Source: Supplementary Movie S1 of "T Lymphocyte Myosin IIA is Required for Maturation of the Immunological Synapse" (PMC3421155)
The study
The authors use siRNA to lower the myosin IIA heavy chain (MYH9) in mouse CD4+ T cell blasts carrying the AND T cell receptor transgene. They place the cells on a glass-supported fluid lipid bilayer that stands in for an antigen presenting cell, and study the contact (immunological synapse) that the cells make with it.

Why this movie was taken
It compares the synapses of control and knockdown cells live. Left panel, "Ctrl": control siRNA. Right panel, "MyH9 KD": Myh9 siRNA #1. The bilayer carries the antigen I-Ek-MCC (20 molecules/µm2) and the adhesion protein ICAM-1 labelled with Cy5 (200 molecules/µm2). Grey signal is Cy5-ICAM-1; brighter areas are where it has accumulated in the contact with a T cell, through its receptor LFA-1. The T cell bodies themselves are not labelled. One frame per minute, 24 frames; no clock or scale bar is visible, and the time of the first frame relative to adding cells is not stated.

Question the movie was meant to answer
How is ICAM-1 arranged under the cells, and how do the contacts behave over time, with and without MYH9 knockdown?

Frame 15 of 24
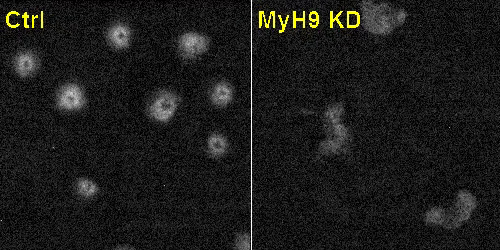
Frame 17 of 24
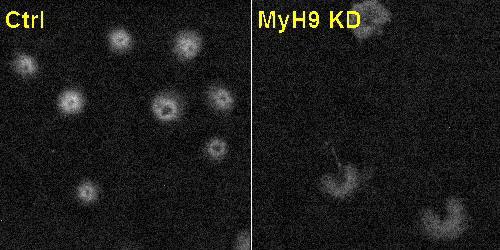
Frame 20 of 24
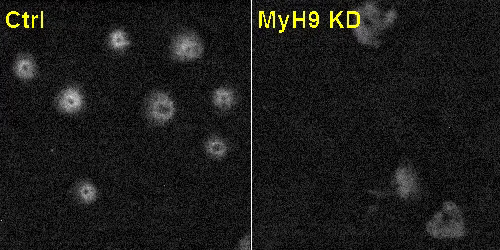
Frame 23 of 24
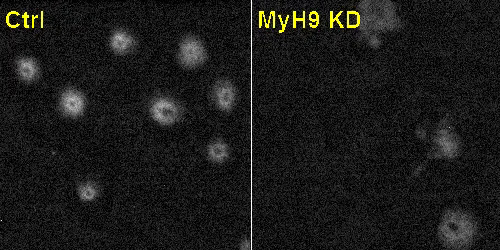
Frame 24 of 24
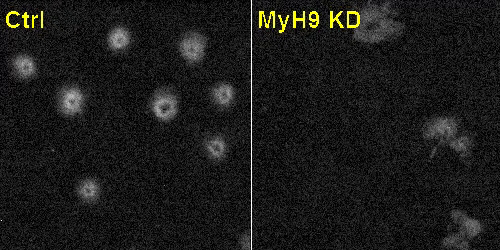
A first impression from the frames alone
The crawling knockdown cell leaves ICAM-1-bearing threads and islands that vanish within a minute or two. Seen: an island is left behind at frames 14-15, a long thin thread at frame 16, a shorter one at frame 17, and further strands or islands at frames 19-24. Each fades or is replaced within one or two frames. Known: ICAM-1 is mobile in a fluid bilayer, so unbound ligand should disperse; a lasting line needs something holding it. Inference: LFA-1 on stretched membrane tethers or retraction fibres, or on shed membrane. The short life favours retractable tethers, but weakening adhesion on shed material fits too. No control contact shows such threads, but no control crawls, so the trail may come from crawling rather than from loss of myosin IIA.

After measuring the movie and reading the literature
One crawling knockdown T cell trails short-lived threads
One T cell treated to lower myosin IIA breaks away and crawls, with thin threads of the adhesion protein ICAM-1 behind it, and each thread that could be followed had left its place by the next one-minute frame.

Three limits come first. This is one cell of three knockdown cells in one movie; no control cell crawls; and neither membrane nor LFA-1 is labelled. What follows describes that cell and cannot assign the threads to loss of myosin IIA.

In the knockdown panel the left cell opens its ICAM-1 ring at about frames 10-13 and travels about 224 px over frames 13-24, while its right neighbour covers about 52 px over 13-23. Behind the traveller are thin ICAM-1-bright threads and small islands. They are real: ten measured segments stand 19-40 grey levels above background, where the best of 150 equally optimised random lines reached 7-14. The longest, at frame 16, is about 30 px, or about 7 µm on a scale inferred from Fig. 2B.

They belong to the rear. Eight of ten lie within 23 degrees of straight behind the cell, and nine of ten cover ground the contact held in the last three frames, against 2.25 expected by rotation. They are not a standing trail: nine of nine testable sites are at background one frame later, and six of ten lines occupy pixels that were dimmer a frame before.

Whether they are attached is less clear. Six of ten join the contact at low threshold, including both long threads; four are separate at every threshold, and only three remain joined at the strictest. Tethers or retraction fibres holding ICAM-1 through LFA-1 remain the best reading (about 65%), but shed or snapped pieces that clear quickly may account for several (about 27% as the main cause). One frame per minute cannot decide.

Control contacts show none in about 190 contact-frames, with a detector that found every pasted thread. Yet the controls, like the slow knockdown neighbour, stay put. The threads go with crawling in this one cell. Movie S2 has another label; one knockdown cell there leaves static TCR dots.

The source paper reports symmetry breaking and motility and cites earlier work on impaired de-adhesion from ICAM-1. It does not describe the threads, and Figs 1-5, 7 and A2 do not show them. The nearest result I opened is in T cells crawling on ICAM-1 with calpain blocked, whose thin LFA-1-bearing rear extensions rupture and leave trails; myosin inhibition also hinders uropod detachment. This is therefore a new example of known behaviour. What is left as new is the quick clearing on a fluid bilayer, seen once. The test is membrane, LFA-1 and ICAM-1 every few seconds, with control cells crawling on ICAM-1 without antigen.

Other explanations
1. Shed membrane or snapped tethers that soon lose ICAM-1. For: 4 of 10 segments are separate at every threshold, the islands look detached, and calpain-blocked T cells shed LFA-1 (PMC2994845). Against: nothing remains at 9 of 9 sites, and 6 of 10 segments sit on pixels dimmer the frame before, so a fixed deposit is excluded though a drifting or quickly clearing one is not. About 27% as the main cause; a mixture with tethers is likely.
2. Crawling alone, without any part for myosin IIA loss. This concerns cause and fits either structure. No control cell crawls, and the slow KD neighbour has no threads. Not excluded, about even odds.
3. Forward or side filopodia. Against: 8 of 10 point backwards. 19b may be one. About 5% as the main cause.
4. Bilayer defect or lagging free ICAM-1. Against: lines change place and angle each frame and stay with this cell. About 3%.
5. Noise or repeated frames. Excluded by the line null and frame checks. Under 1%.

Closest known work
Nearest, opened: PMC2994845. Human T lymphoblasts crawling on ICAM-1 with calpain blocked form 'thin LFA-1-expressing extensions' at the rear that eventually rupture and leave LFA-1 trails. Same: thin LFA-1/ICAM-1 structures at the rear of a crawling T cell. Different: calpain not myosin IIA, ICAM-1-coated surface not a fluid bilayer with antigen, LFA-1 labelled not ICAM-1, lasting trails not quick clearing. Left as new: ICAM-1 itself gathered into rear threads on a fluid bilayer and cleared within a frame or so, in one cell.
Opened: PMC4136924. Mst1 loss or myosin inhibition hinders uropod detachment in T cells; Mst1-mutant cells form long uropods on ICAM-1. No ICAM-1 threads or bilayer in the passages read.
Opened: PMC3421155, the source; motility, no threads.
Search openings only: PMC6748831 (TCR-rich ectosomes on bilayers), PMC8230032 (neutrophil tethers). Morin 2008 and Smith 2003 were seen only as citations.

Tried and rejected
Deposited, fixed trail: rejected, 0 of 9 sites keep signal one frame later. All strands continuous with the cell: not upheld, 4 of 10 separate at every threshold and only 3 of 10 joined at 4 SD. All strands over old footprint: one exception, 19b. Threads in control contacts: 0, with a working positive control after a badly built one failed. Threads in the other two KD cells: the right one has none; the top one has lobed, broken contacts partly under the label, with blobs but no clear thread. Threads in S2: no comparable thread, only static TCR dots behind one KD cell. Artefacts: no repeated frames or background change. Searches for migrasomes and T cell trails gave no closer match. One guessed id for Morin 2008 was not in the open collection. Could not be run: crawling control cell, faster sampling, membrane or LFA-1 label.

